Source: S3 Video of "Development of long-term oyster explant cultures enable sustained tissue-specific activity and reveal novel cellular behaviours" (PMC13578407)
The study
The authors keep pieces of adult Ostrea edulis tissue (heart, visceral mass, mantle, gill) in one basal medium (L-15 mixed with artificial seawater, 20 °C, in the dark) and follow both the tissue and the cells that are shed or migrate from it.

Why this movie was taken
To follow live cells in a heart-derived culture, including pigmented, granule-containing cells and multicellular structures the authors call microtissues. It is unstained, greyscale transmitted-light imaging, apparently phase contrast; no fluorescent marker. One field is shown, with a boxed inset at upper left that appears to enlarge the spot marked by the white arrow. Nothing in the frames is named. Microtissue time-lapses were generally taken with a 20× objective every 15 min, probably also here; no clock or scale bar is visible.

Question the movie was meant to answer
How do the individual cells and the cell groups in this culture behave over time, in position, size, shape and contacts?

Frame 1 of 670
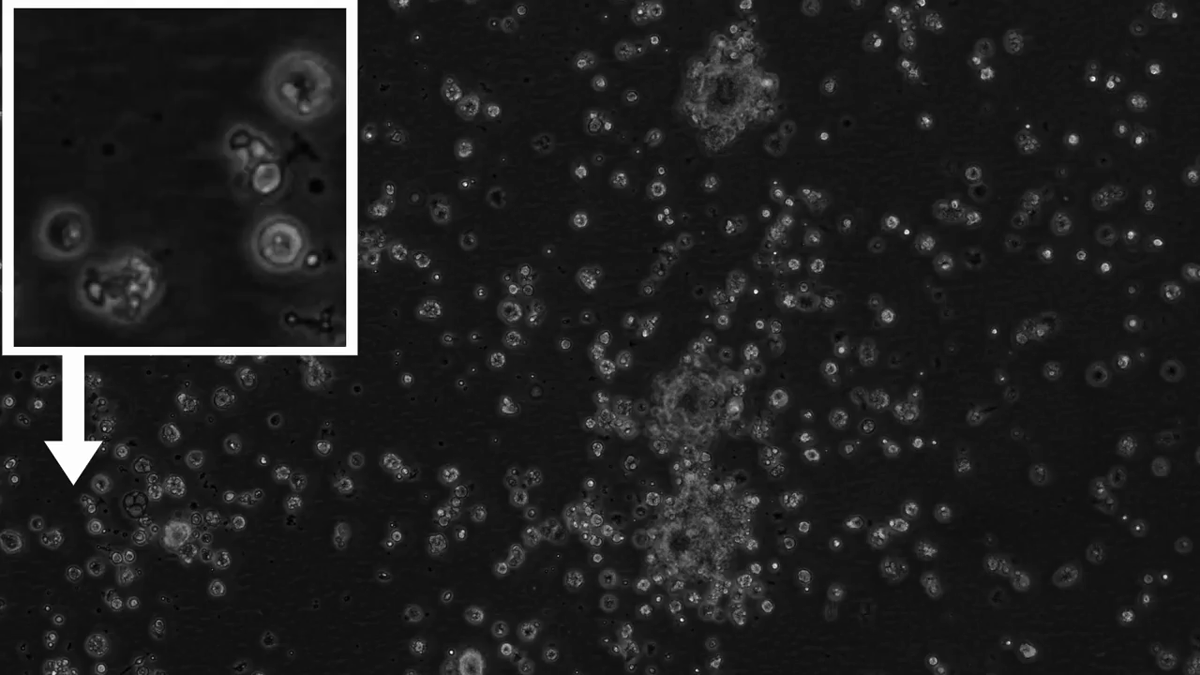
Cells that have left an adult flat oyster's heart now live apart from their organ, some singly and some gathered into multicellular microtissues. A bivalve heart is a thin-walled pump of muscle and connective tissue. Its open circulation bathes it in hemolymph, so the shed population probably mixes hemocytes with heart-wall cells, including pigmented cells. Bivalve auricles are known to carry granule-filled brown cells linked to the pericardial glands and excretion. In other bivalve work, hemocytes crawl, engulf particles and clump readily once removed from the animal. The movie asks whether these cells move, change shape, and join or leave the groups.

At the start, most cells are rounded and scattered, with few obvious spread lamellae, so they are probably only weakly attached, although one frame cannot show whether they are motile. Refractile granules or vacuoles fill many of them. In the enlarged spot, one cell is smooth and compact, while others are irregular and packed with inclusions, which could mean storage, phagocytosis or degeneration. Three larger, loose aggregates are already present, two of them almost touching and fringed by individual cells. Those fringe cells could be joining, leaving or merely lying nearby; only later frames can tell.

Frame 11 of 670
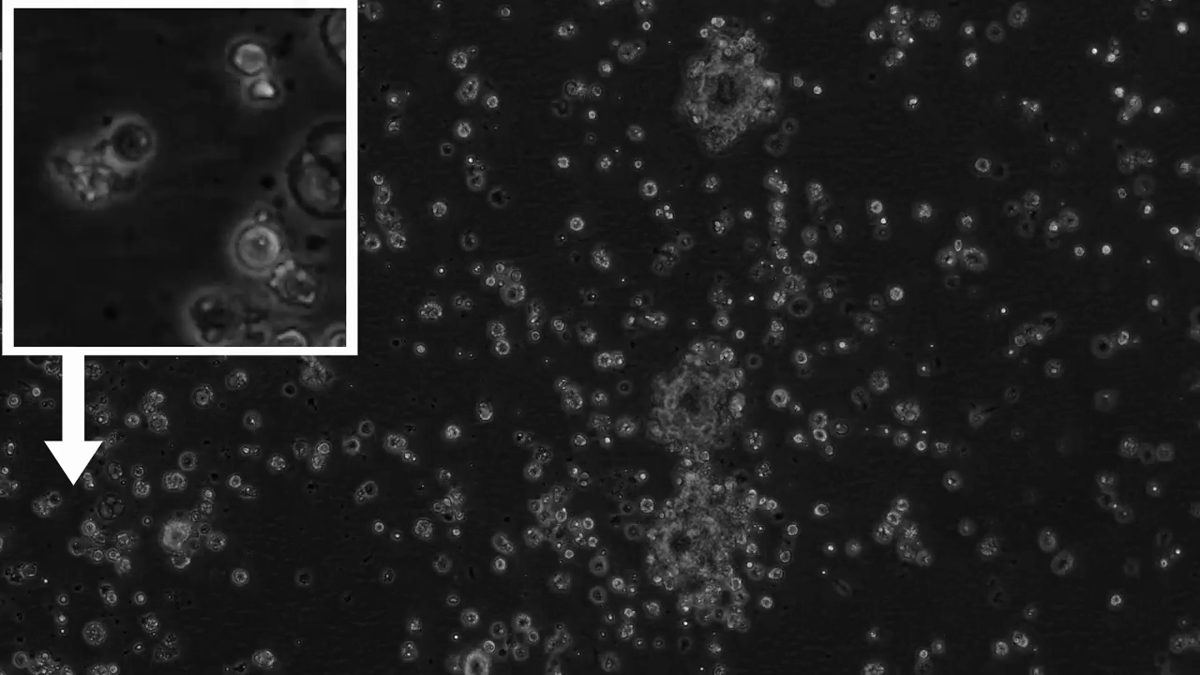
Loose cells are being carried past the microtissues, so at this stage attachment to the dish, more than crawling, probably decides who moves. Across the field most displaced cells shift the same general way, toward the uppermost microtissue, often by more than half a cell width between successive images, while a minority hardly move at all. A shared direction with unequal distances fits gentle fluid drift acting on unequally attached cells; some amoeboid crawling may add to it, but cell relocation alone does not show it. The jumps are not bursts of speed, because the movie holds each image for several frames.

In the enlarged spot, a smooth round cell and a granule-packed irregular cell, apart at the start, come into contact and shift together to a new position. The compact bright cell nearby barely moves, but another granular cell comes to lie against it. The new pair could reflect adhesion, early engulfment or chance contact.

The cores of the three large aggregates stay anchored, the uppermost with its outline almost unchanged. The lowest is the loosest, its fringe rearranging as cells move past, and loose cells beside the middle one have also changed, so many fringe contacts are temporary.

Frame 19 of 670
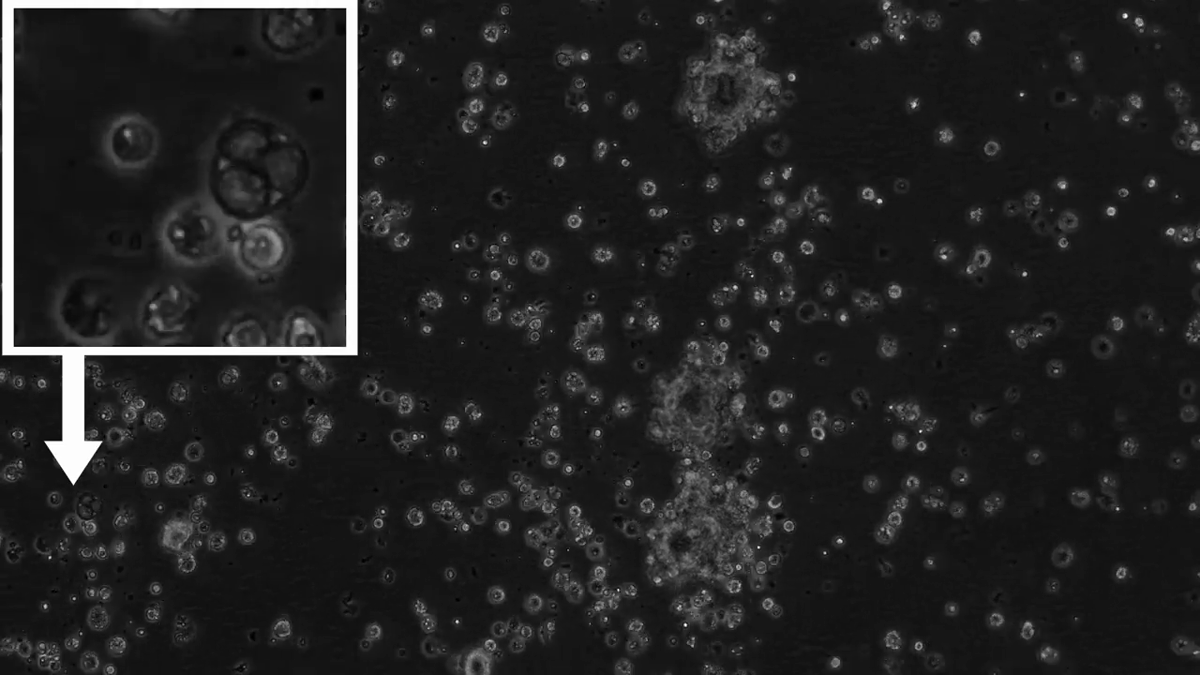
Contacts between the single cells are proving brief and reversible. The smooth round cell stays in place while its granule-packed partner separates, passes beyond it and leaves the enlarged spot. This weakens early engulfment as an explanation for the pair. The compact bright cell also exchanges neighbours: the irregular granular cell once against it seems to shift around it and separate, while another inclusion-bearing cell settles alongside.

A much larger, phase-dark round body moves in from the edge of the enlarged spot and comes to rest against the bright cell. Its three rounded compartments change orientation while its outline stays round, so it is probably rolling as a unit. It could be a pigmented cell with large vacuoles, a few cells within one envelope, or a foreign organism; marine protists such as thraustochytrids are common contaminants of oyster cultures [PMC7271890]. Nothing here shows division. Rolling favours weak attachment and passive transport for this body, though others may crawl.

The microtissue cores hold position. Beneath the lowest one, a fringe of loose cells parts from the tissue and leaves it with a cleaner edge, so those cells were lying against it more than joined to it.

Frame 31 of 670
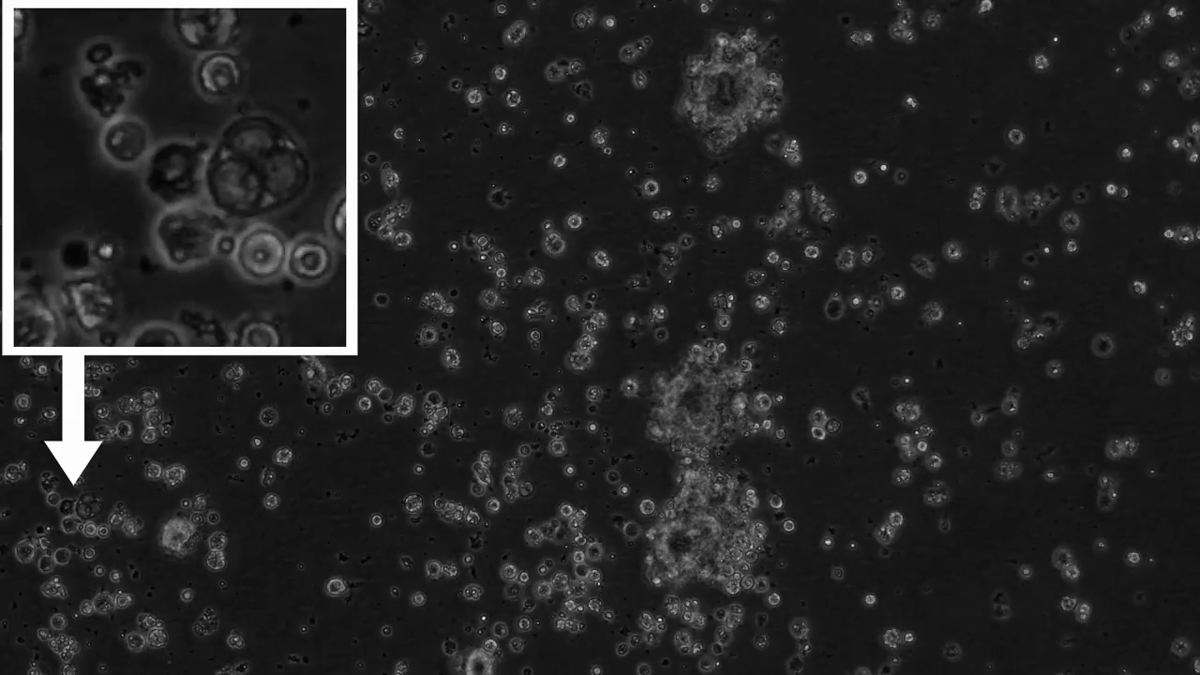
A small cluster is now assembling cell by cell around the compartmented body, so some contacts outlast the brief ones described earlier. The body, the bright cell and their granular neighbour stay together throughout, while a dark granular cell first touches that neighbour, then shifts along it until it lies between the body and the smooth round cell. A second small ring-shaped cell later settles against the bright cell, making a short chain. Arrival followed by retention suggests cell-cell adhesion, as in the reversible clumping of bivalve hemocytes known from other work, although crowding could also trap weakly attached cells.

Not every visitor stays put: a ragged, inclusion-filled cell meets the smooth cell on one side and then appears on its far side. A nearby refractile cell, probably the same one throughout, goes from round to angular, which favours active deformation over pure jostling. The compartmented body shows no division.

The lowest microtissue starts to gain members too: a few round cells come to rest against one flank and stay there, individually distinct. The other two keep their outlines, so aggregation is so far a matter of a few cells at a time, around the body and along that flank.

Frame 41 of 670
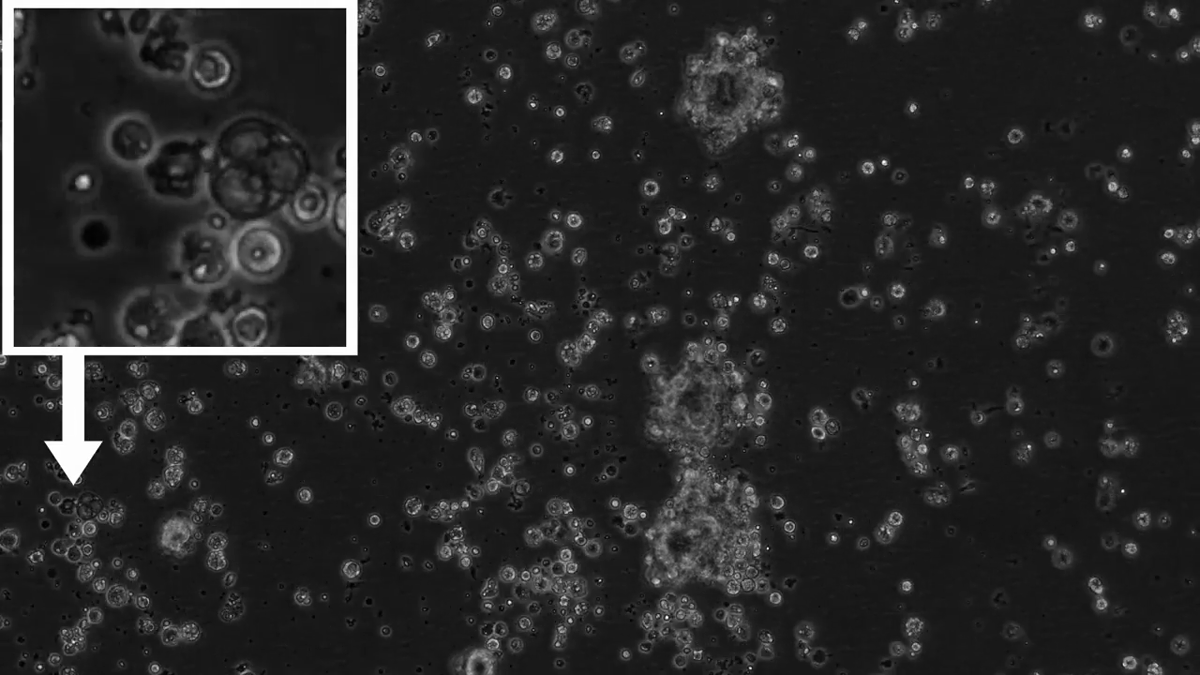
The cluster around the compartmented body is trading members and contacts as well as gaining them, so its adhesions are selective or short-lived. The body keeps its compartments in the same orientation and stays against the dark granular cell, as if neighbours now brace it or it has stuck to the dish; the earlier rolling has stopped. The small ring-shaped cell leaves the bright cell and, if it is the same one, reattaches to the body's flank. The granular neighbour pulls away from the dark cell but stays near the bright one, passing from a broad, angular shape through a hazy, veil-like margin to a more compact form. That suggests a lamella extending and retracting, though focus could contribute.

Larger granular cells gather just below, while the ragged cell parts from the smooth cell. A tiny bright particle and a dark sphere also shift, so passive jostling still acts alongside any crawling. The lowest microtissue retains the round cells that docked along its flank, while the loose cells beneath it draw into a small clump that remains separate. Docking on the tissue is therefore more lasting than most contacts between free cells. The other two microtissues remain unchanged in outline.

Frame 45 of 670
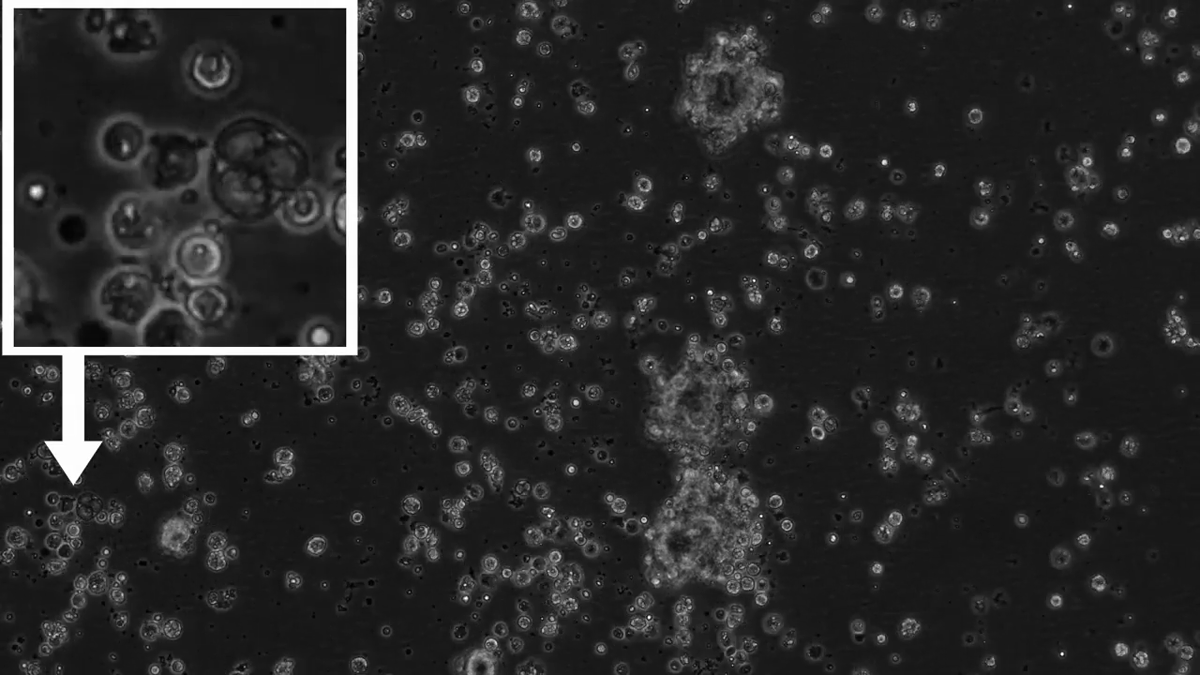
The bright cell, until now one of the steadier members of the cluster, has come off the compartmented body and joined the cells below. It now lies against a ring-shaped cell there, while its long-standing granular neighbour moves farther and separates, ending up just below the smooth cell. So even the contacts that seemed to last are reversible, which argues against tight junction-like bonds and for weak adhesion or simple crowding.

The displaced cells, the tiny bright particle and the dark sphere all move broadly the same way by different distances. The same happens across the field, where the shared direction of loose cells has swung round: they had been edging toward the uppermost microtissue and away from the enlarged spot, and now move mainly toward the spot's side. A change of direction shared by cells and inert-looking particles points to moving fluid acting on unequally attached objects, so relocation alone is not evidence of crawling.

The body barely shifts and its compartments keep their orientation, with the dark granular cell and the flank cell still beside it, so it is probably stuck to the dish or wedged. The dark granular cell becomes smoother and rounder, possibly by retracting its edges. The large microtissues stay anchored.

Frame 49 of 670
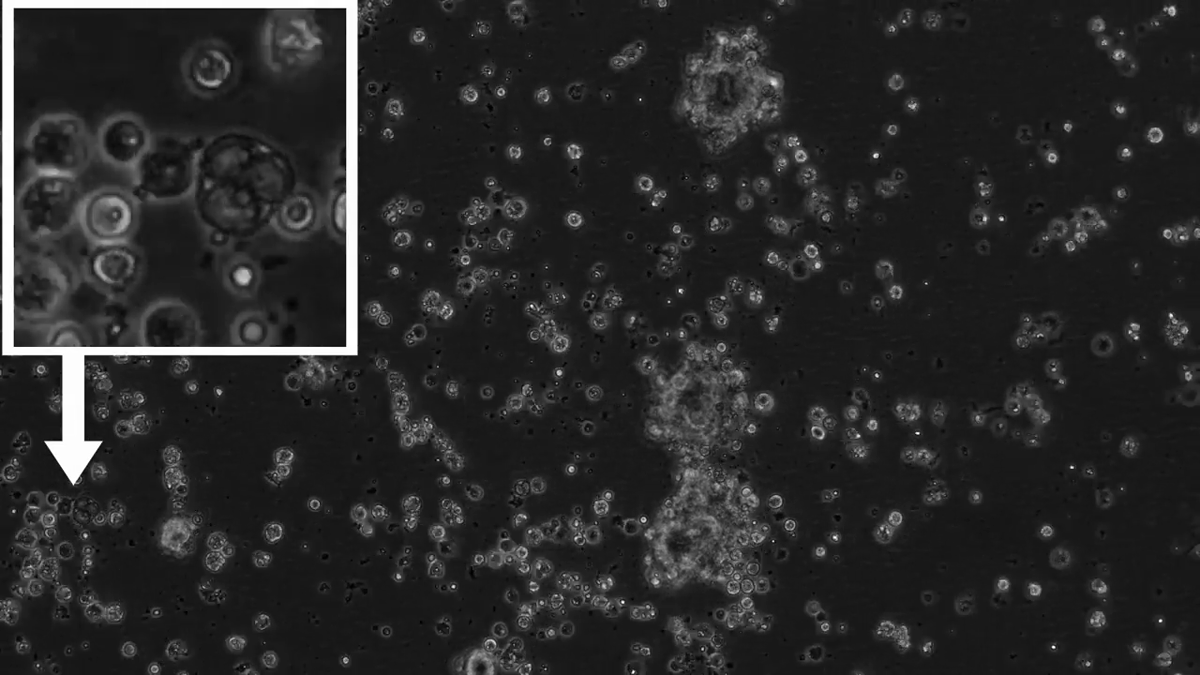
The loose cells are being carried past a small set of held cells, so attachment to the dish is probably what decides who moves. The bright cell and the ring-shaped cell beneath it travel together, still touching and in the same arrangement, until they lie below the smooth cell. That fits cell-cell adhesion, although two free cells in the same flow could also stay paired. Granular cells and a small bright particle are displaced broadly the same way, if they are the same ones, which strengthens passive drift over independent crawling.

The smooth cell hardly moves, while the compartmented body shifts only slightly with its flank cell, its compartments keeping their size and orientation. The dark granular cell, still between body and smooth cell, becomes more angular with small pointed corners, possibly re-extending an edge after rounding. A bright inclusion in the smooth cell changes position, through internal movement or rotation in place. The large microtissues remain anchored, without visible growth, as loose cells around them rearrange.

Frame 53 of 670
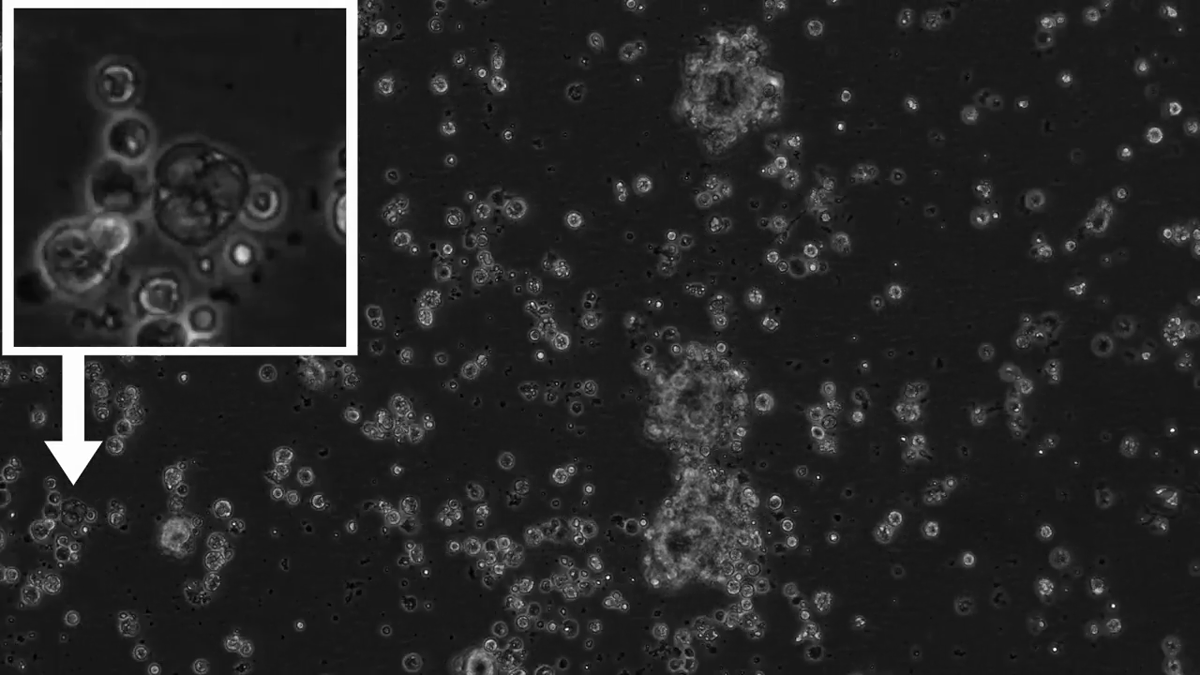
The compartmented body is less firmly held than I suggested: it shifts toward the smooth cell with its flank cell still attached and its compartments in the same orientation, so it slid or was pulled without rolling. The pair moving as one supports real adhesion between them. The smooth cell stays put and seems the true anchor here. The dark granular cell pivots beneath it, losing its pointed corners and rounding up, as if it released its edges before being repositioned.

Together with a newly arrived ring-shaped cell, these cells now form a short chain. It ends in a large granular cell overlapped by a bright cell, probably the earlier one. That overlap could be stacking or early engulfment. If so, its ring-shaped partner has separated from it, so that pairing was temporary too. Neighbours shift in different directions, which weakens simple one-way drift; local crawling, tugging or eddies could all contribute. The large microtissues stay anchored, with outlines unchanged.

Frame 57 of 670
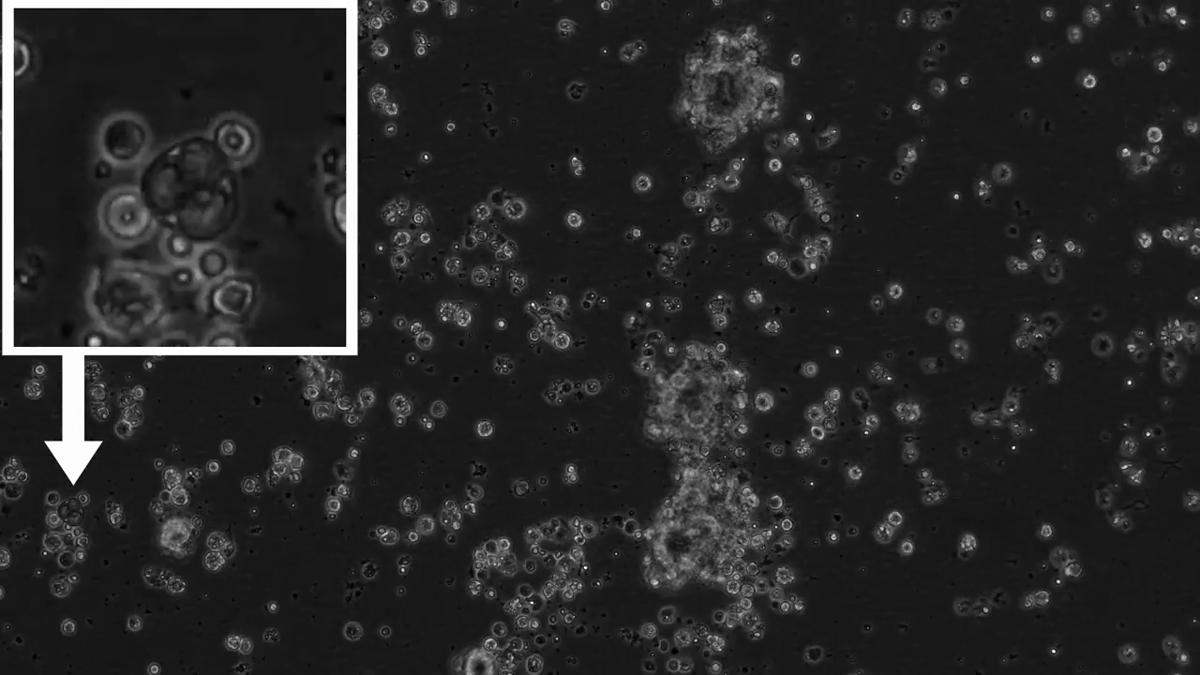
The compartmented body turns as one unit and carries its flank cell with it, the best evidence so far that these two truly adhere. All the compartments swing the same way around the body's centre, and the flank cell travels by a similar angle, keeping to the same side. The body's outline is slightly flattened, perhaps from being pressed by neighbours or tilting as it pivots. Its compartments neither separate nor multiply.

The large granular cell, if it is the same one, no longer has a bright cell on top of it, so stacking explains that overlap better than engulfment, although a completed uptake cannot be excluded. Its margin becomes broad and angular, which suggests a spreading lamella. A concentric cell with a central dot now touches the body where the dark granular cell lay; it matches the earlier bright cell in size and structure and is probably that cell, while the dark granular cell is gone. The smooth cell keeps its place above them, so it still behaves as the anchor of the group. The large microtissues hold still while loose cells regroup around them.

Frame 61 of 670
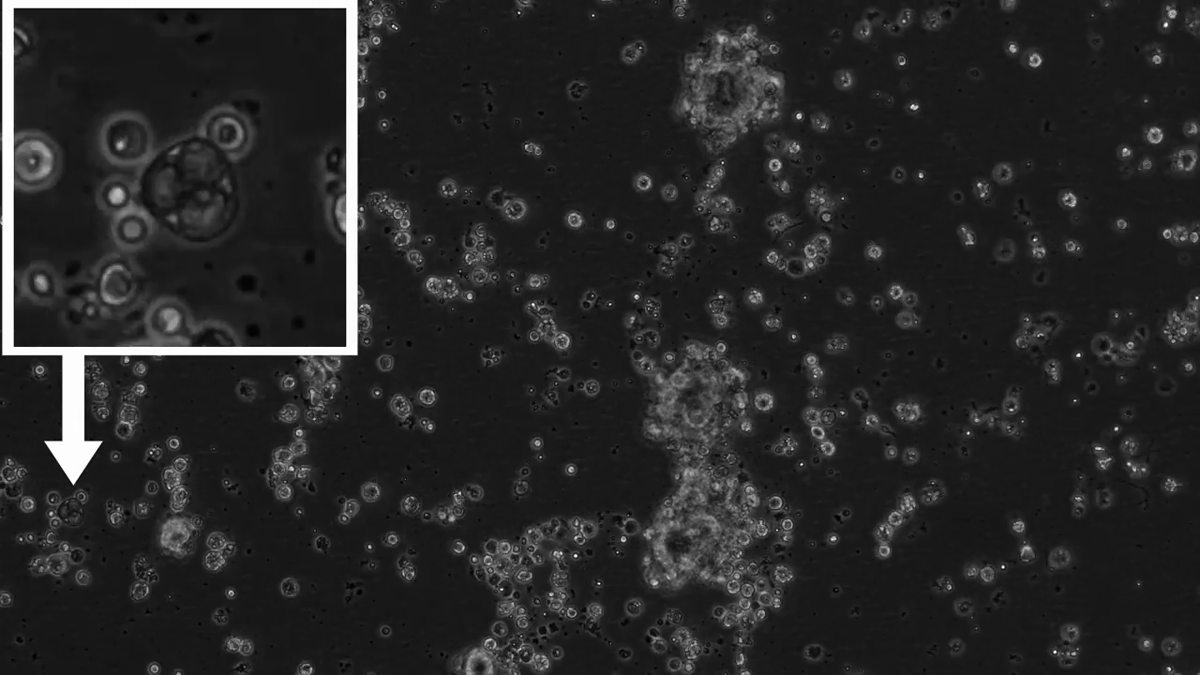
The compartmented body and its two upper neighbours hold together while the cells below and beside them are swept off, so only some of this cluster's contacts resist displacement. The flank cell and the dark round cell, which is the smooth cell of earlier, keep their places, and the body's compartments keep their orientation, so the turning has stopped. The concentric cell separates, apparently moving well to one side, which shows its contact was weak. The angular cell below probably travels the same way and ends rounder, with a crescent-like rim. The large spreading cell is no longer recognisable there. This shared direction favours drift past held cells over independent crawling.

Two small round cells, probably those previously beneath the body, now lie along its side, as if they slid around it while staying close. The body keeps its slightly tapered outline without the concentric cell, so pressure from that neighbour is unlikely to have shaped it. The bright inclusion in the dark round cell comes back into clear view, as it has before, perhaps through internal movement, rotation or focus. The large microtissues remain anchored.

